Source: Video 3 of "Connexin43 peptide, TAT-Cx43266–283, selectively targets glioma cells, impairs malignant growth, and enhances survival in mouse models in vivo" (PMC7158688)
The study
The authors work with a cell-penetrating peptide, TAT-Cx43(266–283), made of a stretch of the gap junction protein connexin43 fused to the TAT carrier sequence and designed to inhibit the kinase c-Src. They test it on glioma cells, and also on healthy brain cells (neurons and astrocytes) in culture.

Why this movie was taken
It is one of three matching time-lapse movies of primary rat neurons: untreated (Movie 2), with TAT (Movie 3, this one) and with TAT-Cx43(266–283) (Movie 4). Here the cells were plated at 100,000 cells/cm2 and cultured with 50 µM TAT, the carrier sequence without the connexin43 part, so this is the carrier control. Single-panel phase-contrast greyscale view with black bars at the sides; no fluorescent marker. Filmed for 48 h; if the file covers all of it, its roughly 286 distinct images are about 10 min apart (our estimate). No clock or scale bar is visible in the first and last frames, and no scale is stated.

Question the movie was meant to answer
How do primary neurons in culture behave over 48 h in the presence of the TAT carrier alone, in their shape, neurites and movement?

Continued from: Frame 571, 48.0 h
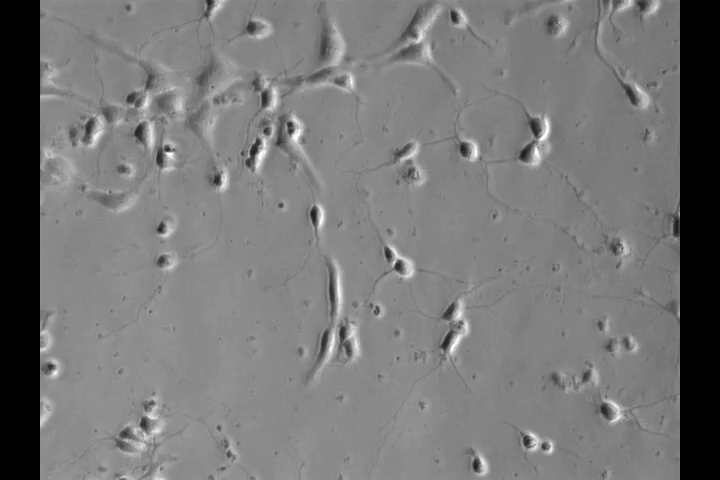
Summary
Dissociated neurons must reattach, regrow neurites and find partners; in general, actin-rich growth cones explore while microtubules stabilise the shafts behind them. At 0 h most neurons here are round and bare. By 6–9 h many carry one or two thin neurites, which extend and withdraw while somata stay nearly still. From about 12 h some neurons also migrate, their somata pausing and then sliding along processes already in contact with another cell, probably driven by process tension and actomyosin and microtubule motors. Some shuttle back and forth along the same track. Between 17 and 41 h longer, partly thickened neurites link cells into a sparse network. One central neuron has a candidate axon for a time, but no axon can be confirmed. Broad, flat cells, probably glia or precursors, spread from the upper clusters after about 23 h. One elongated cell divides at 29.6 h and its lower daughter divides again at 47.7 h; two flat cells probably divide at 42.0 and 45.4 h. Scattered deaths occur earlier (8.8 h, around 24–25 h, 40 h), but loss becomes prominent after 41 h, with rounding, fragmentation and beaded neurites. Many neurons survive at 48 h.

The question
The movie answers the descriptive question clearly for this field, and comparison with the untreated movie gives a partial answer on whether TAT is harmless. With TAT, neurons change from round to polarised or multipolar shapes (0 versus 9.3 and 17.3 h), extend and remodel neurites, build apparent contacts (17.3 and 28.6 h) and move mainly by intermittent soma translocation (about 13–14, 24–25 and 34–36 h). Outgrowth and movement are uneven: a few neurons stay nearly bare. TAT alone therefore does not abolish survival, outgrowth or migration. Untreated neurons form a similar network: a rough measure of thin processes rises about tenfold by 44 h in both movies and dips slightly afterwards. Untreated neurons also turn granular from about 44 h, so late death is not special to TAT. With one field each, a modest slowing or some added death cannot be excluded. Phase contrast cannot show TAT uptake, c-Src activity, synapses or axon identity.

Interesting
1. Somata travel along processes that already touch another cell, and several back off, return or shuttle repeatedly. Contact may anchor traction without fixing a neuron's position. I am confident of the movement, less of the mechanism. Test: track somata with labelled actin, microtubules and centrosomes, and inhibit myosin II or block adhesion molecules.

2. A cell that first looked like a bare neuron divides, and its daughter divides about 18 h later, while broad cells spread, contract and respread and small somata settle on them. Precursors in cortical culture are known to have been mistaken for neurons (PMC7986526), so counts of "neurons" here probably include some. I am confident of the two divisions, less of the identity. Test: stain for GFAP, nestin, Olig2 and βIII-tubulin, add EdU, and compare cultures with an antimitotic.

3. At lower right, connected cells fail one after another between 46.5 and 47.7 h, and neurites near the dying right-hand neuron become beaded. Damage could spread between contacting cells, or they could share local stress such as low trophic support, which the late deaths in the untreated movie make plausible. Low confidence, as this is one field. Test: image caspase-3/7 and membrane-permeability dyes, and compare the spatial clustering of deaths across untreated and TAT cultures, with and without trophic supplements.

